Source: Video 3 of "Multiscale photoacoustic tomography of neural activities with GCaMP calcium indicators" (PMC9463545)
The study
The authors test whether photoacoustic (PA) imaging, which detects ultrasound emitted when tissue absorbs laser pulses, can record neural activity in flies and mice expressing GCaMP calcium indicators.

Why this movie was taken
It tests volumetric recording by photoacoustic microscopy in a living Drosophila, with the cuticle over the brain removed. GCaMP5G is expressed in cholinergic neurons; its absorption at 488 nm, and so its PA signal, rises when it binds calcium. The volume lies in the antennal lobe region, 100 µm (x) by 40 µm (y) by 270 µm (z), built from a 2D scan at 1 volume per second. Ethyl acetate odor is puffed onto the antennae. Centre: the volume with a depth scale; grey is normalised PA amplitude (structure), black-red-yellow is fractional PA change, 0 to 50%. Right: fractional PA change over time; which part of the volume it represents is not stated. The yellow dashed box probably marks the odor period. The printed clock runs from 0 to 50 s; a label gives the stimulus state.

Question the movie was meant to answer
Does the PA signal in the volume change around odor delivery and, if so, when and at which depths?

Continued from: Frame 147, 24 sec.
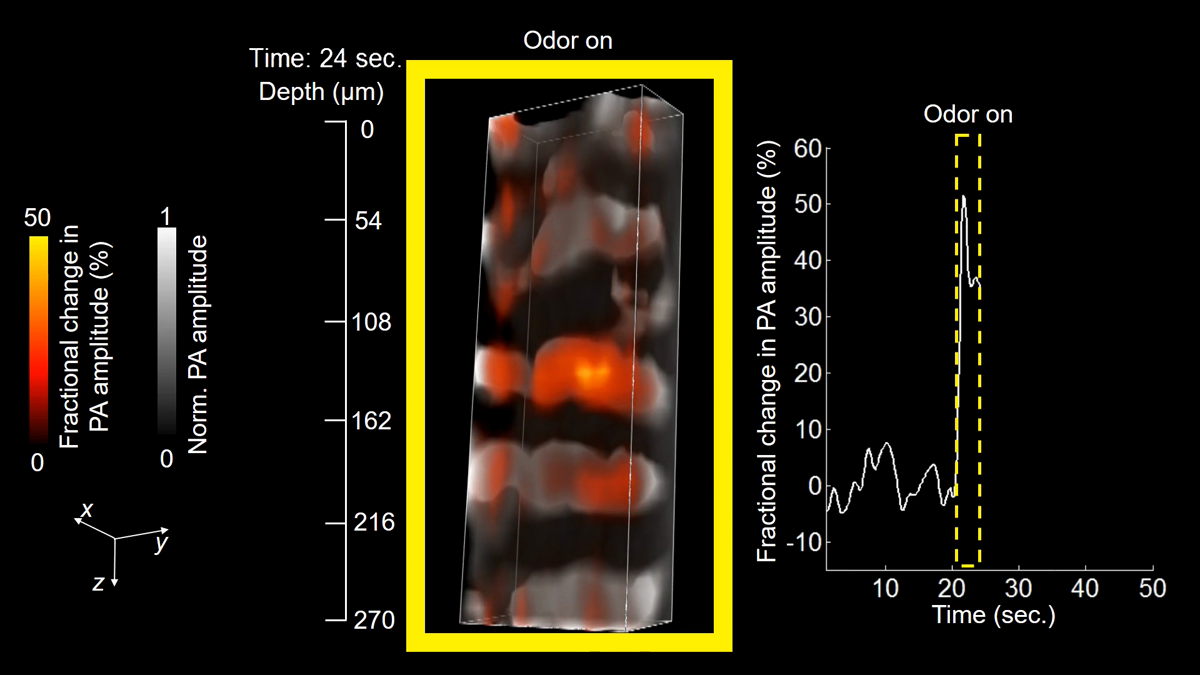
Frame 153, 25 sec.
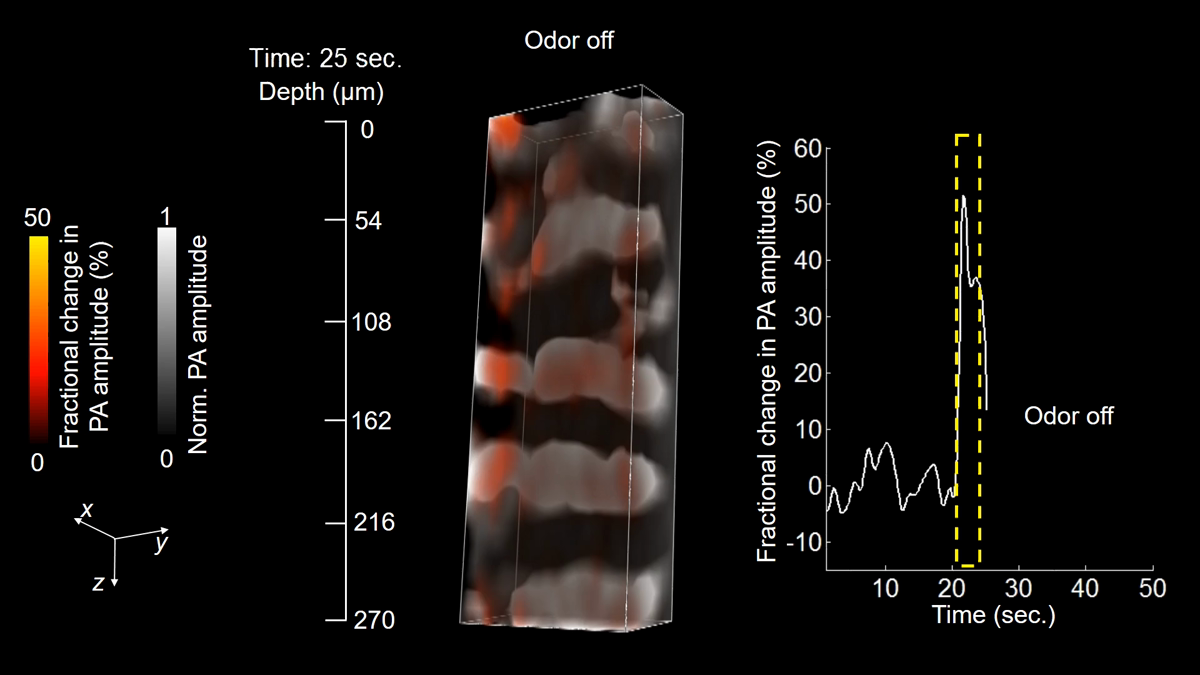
The odor response collapses as the odor ends: the trace falls from about 36% to 14% within roughly a second of the box closing near 24 s. Without odor, receptor neurons probably stop driving projection neurons, so calcium is pumped out and unbinds from GCaMP5G, fast enough to follow this fall. The quick drop supports ongoing firing as the cause of the plateau and weakens slow clearance or lingering odor.

The loss is selective. The 120–155 µm core fades almost completely in one volume update, and the one-sided gain at 175–210 µm, the deepest spot and one superficial corner drop with it. The patches along the outer edge, which appeared during the odor, fade only partly. The opposite surface corner, which dimmed at odor onset, has been brightening since and is now stronger than before the odor. These slower, opposite changes do not look like the core's calcium response; a small tissue shift or slow local change could cause them, and the apparently fixed grey structure cannot show which. Airflow stopping with the puff remains an alternative, since no odorless puff is shown here.

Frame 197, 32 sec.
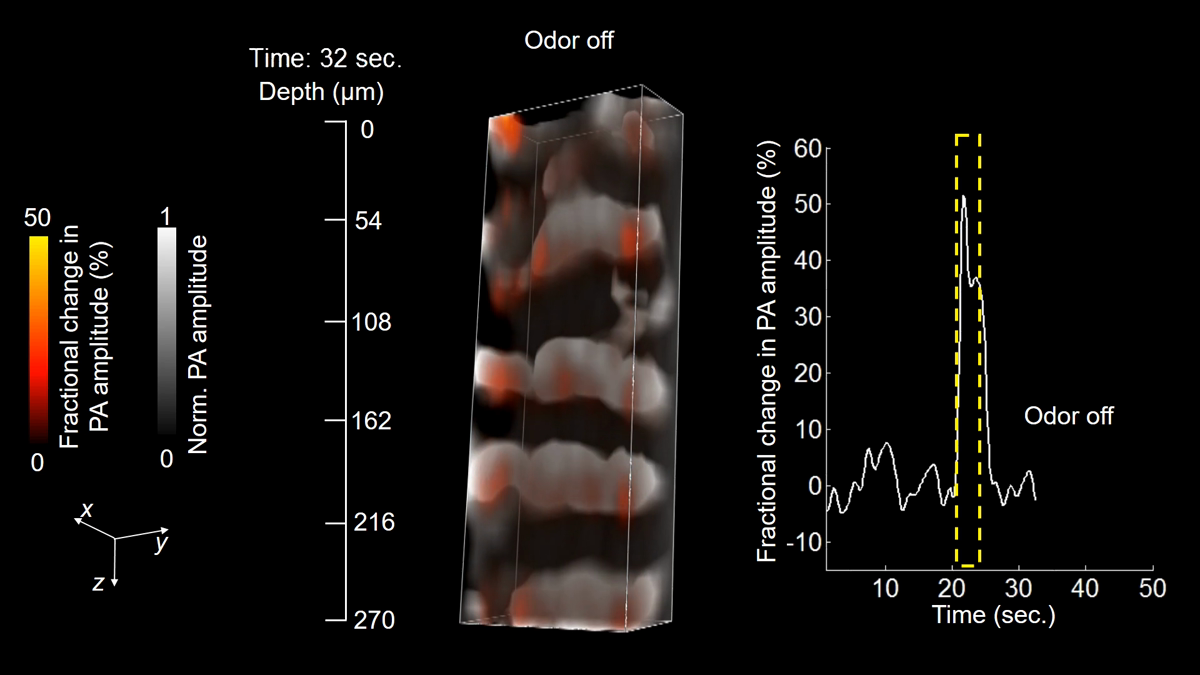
The lobe's core response recovers fully from the odor and returns to resting fluctuations. The trace reaches about zero by 26 s, roughly two seconds after the box closes, then wanders between about −3% and +3%, within its pre-odor range. With receptor neurons probably no longer driving projection neurons, pumps can restore resting calcium and GCaMP5G unbinds. In other fly work, some glomeruli show responses that outlast or follow the odor (PMC5960692); here the trace shows none beyond the resting range.

Not every part returns. The surface corner patch that dimmed at odor onset reaches its brightest at about 26 s and stays above its pre-odor level through 32 s, so slow movement or a local change may outlast the response. The 120–155 µm band nearly empties at 27 s, regains modest gain at 28–31 s and fades at 32 s, followed by the trace's small swings. This again supports that band as the trace's source, and probably reflects renewed spontaneous firing, though noise or slight motion remain possible. A patch on one side at 50–80 µm, weakened during the odor, is strong again from 28 to 32 s, so these fluctuations remain local.

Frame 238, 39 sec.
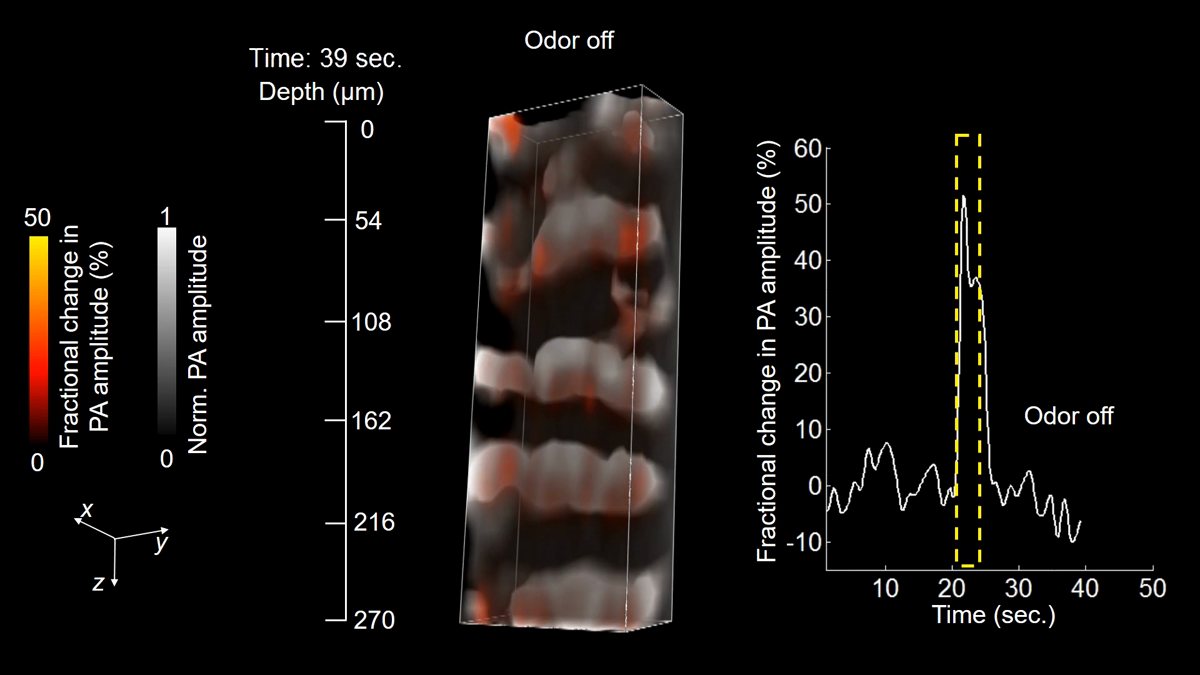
The lobe sinks below its resting range while its signal starts to swing faster. The trace reaches about −9% at 36 s and −10% at 38 s, against a pre-odor low of about −5%, with rebounds to about −2% before and between. Cholinergic neurites may be firing less than at rest, but in other fly work, inhibition after an odor usually starts as the odor ends, not some 12 s later. Slow bleaching, a small shift or slight defocus is at least as likely.

The middle of the 120–155 µm band gains at about 34–35 and 36–37 s and nearly empties after each, with the trace following by half to one second, strengthening the case that it is the source. A two-second cycle is the fastest that one volume per second can show, so it could be bursting, noise or an undersampled heartbeat. The 50–80 µm patches stay strong and tissue just below them gains slightly around 36 s, so a uniform laser decline cannot explain everything.

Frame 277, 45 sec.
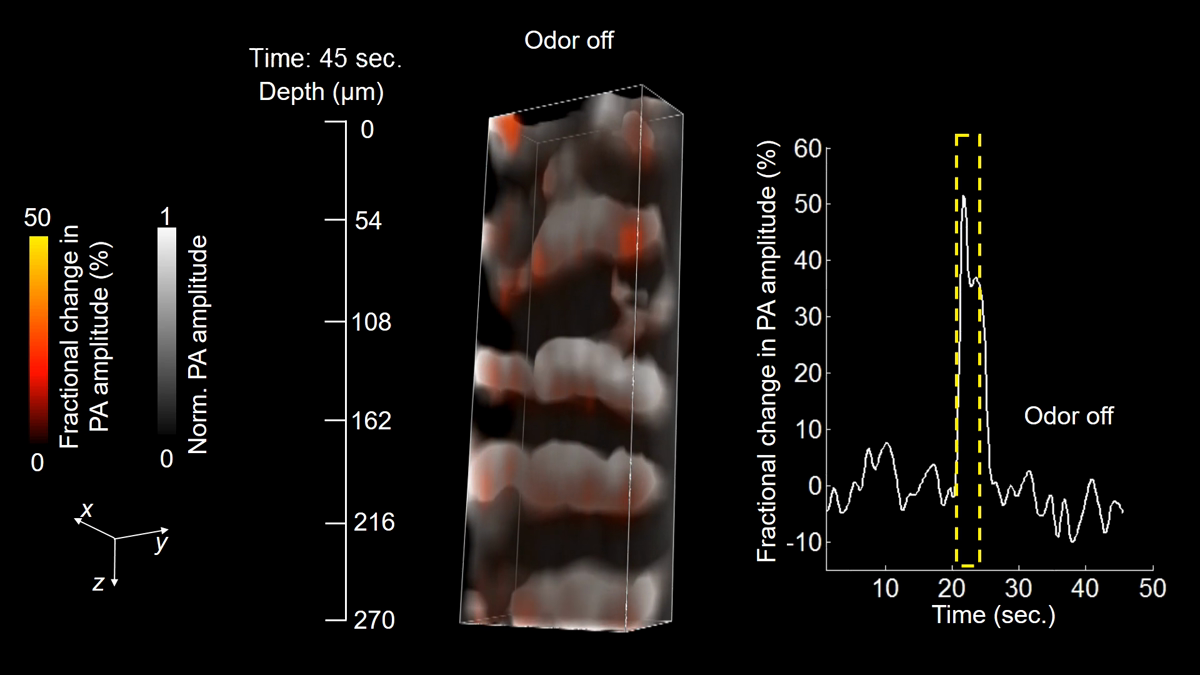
The lobe stays mostly below its pre-odor level, but it can still climb back: the trace rises from about −6% to +1% near 41 s, falls to about −8% near 43 s, partly recovers and ends near −5%. That rebound argues against steady bleaching as the sole cause of the sag, though slow drift could still sit beneath the fluctuations. The swings now last three to four seconds, so the two-second alternation in my last note was not a stable rhythm.

The middle of the 120–155 µm band gains at 40 s, fades by 42 s, regains gain at 43–44 s and nearly empties at 45 s. With its usual delay of half to one second, the trace follows each step: it peaks near 41 s, bottoms near 43 s and recovers by 44 s. Spontaneous receptor-neuron firing relayed to projection neurons could cause this, as could noise or slight motion. The 50–80 µm patches persist while the gain just below them fades. No second odor-sized response appears.

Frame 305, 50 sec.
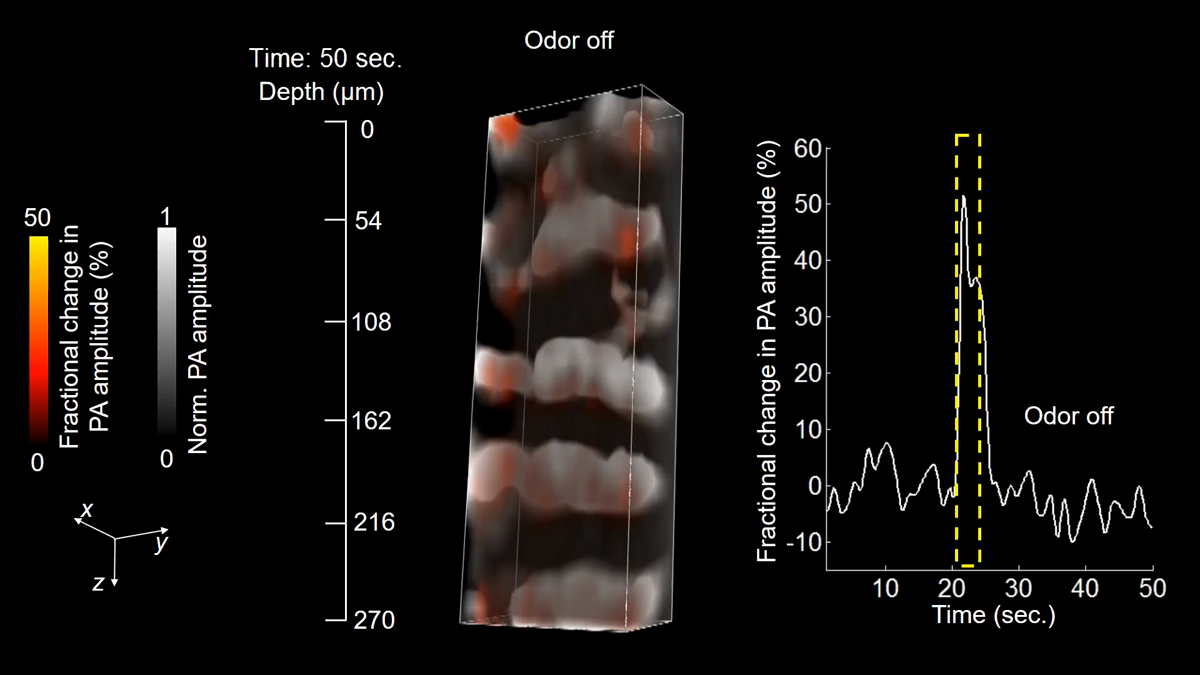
The lobe ends the recording in spontaneous or instrumental fluctuation, with no second odor-sized response. The trace rises from about −5% to zero near 48 s, then falls to about −7%. The middle of the 120–155 µm band gains at 47–48 s and has mostly emptied by 50 s, so this swing matches the trace as the earlier ones did. Receptor neurons may briefly drive projection neurons there, with calcium then cleared, but noise or slight motion fits too. One side of that band keeps its gain as the middle fades, so the change is local. The lows since 38 s do not deepen, which weakens progressive bleaching.

Overall, the signal rises to about 52% with the odor, mainly at 120–155 µm and more weakly at 175–210 µm with much the same time course, and returns to baseline about two seconds after odor-off. This fits odor-driven calcium entry, but one trial without an odorless puff cannot separate odor from airflow.

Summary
Odor-excited olfactory receptor neurons release acetylcholine onto projection neurons in antennal lobe glomeruli. Calcium entering these cholinergic cells raises GCaMP5G absorption and so the PA signal. Before odor, the trace wandered between about −5% and 8%, following the gain at 120–155 µm with a delay of roughly half a second; spontaneous firing, noise or slight motion could cause this. It turned up at about 20.5 s, as the odor box opens, and peaked near 52% about a second later. The gain was strongest at 120–155 µm, where receptor terminals and projection-neuron dendrites probably loaded with calcium together. The trace fell to about 35–37% at 23–24 s while odor was still marked on, consistent with the phasic onset and tonic firing known from fly projection neurons (PMC4466247). After the box closed near 24 s, it returned to about zero by 26 s, probably as calcium entry stopped and pumps cleared it. From about 36 s it sagged, reaching −10% at 38 s, with partial rebounds and no second odor-sized response.

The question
The movie answers when clearly and at which depths partly. The signal rises with the odor box and exceeds the largest resting swing about sevenfold (21 s frames), then recovers fully by 26 s, as the 32 s frame's trace shows. The "Odor on" frame at 21 s places the strongest gain at 120–155 µm and a weaker, one-sided gain at 175–210 µm, with small patches at 50–80 µm and a narrow spot in the deepest band. The trace's region is unstated, but its match to the 120–155 µm core before, during and after odor makes that core its likely source. The deeper gains are less certain because echoes could contribute, and decreases are hidden. One trial without an odorless puff cannot prove that odor is the cause: in honeybees, clean air alone activates antennal lobe glomeruli (PMC8691435), and the fixed grey structure cannot rule out motion.

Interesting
First, the response peaks, drops to a plateau during odor, then collapses, and the core shows the same shape as the trace. Receptor adaptation, synaptic depression or GABAergic inhibition could shape this; I am moderately confident in the shape, from one trial, but not the cause. In the paper's Supplementary Video 1, without depth resolution, the PA signal instead climbs until about odor-off and takes about three seconds to halve, so the shape may not generalise. Faster imaging with separate receptor- and projection-neuron drivers, odor-delivery measurement and GABA-receptor blockers would test it.

Second, the gain at 175–210 µm differs from the 120–155 µm core in shape but follows nearly the same time course. It could be a second glomerulus, projection-neuron neurites or an acoustic echo; in the paper's cross-sectional movie with the same trace, one odor-period spot sits directly below another in these two bands. Confidence that it is separate activity is low. Registering the volume to a two-photon glomerular map and testing other odors would help, with a calcium-insensitive absorber to expose echoes and motion.

Third, some superficial patches do not follow the core: one surface corner dims at odor onset, becomes brightest at about 26 s and stays high to 32 s, while the opposite corner brightens during odor. A small tissue shift is the simplest explanation, with low to moderate confidence. The trace also sinks below its resting range from about 36 s, where drift or defocus is at least as likely as reduced firing. Repeated trials, odorless puffs, motion tracking and simultaneous electrophysiology would separate them.

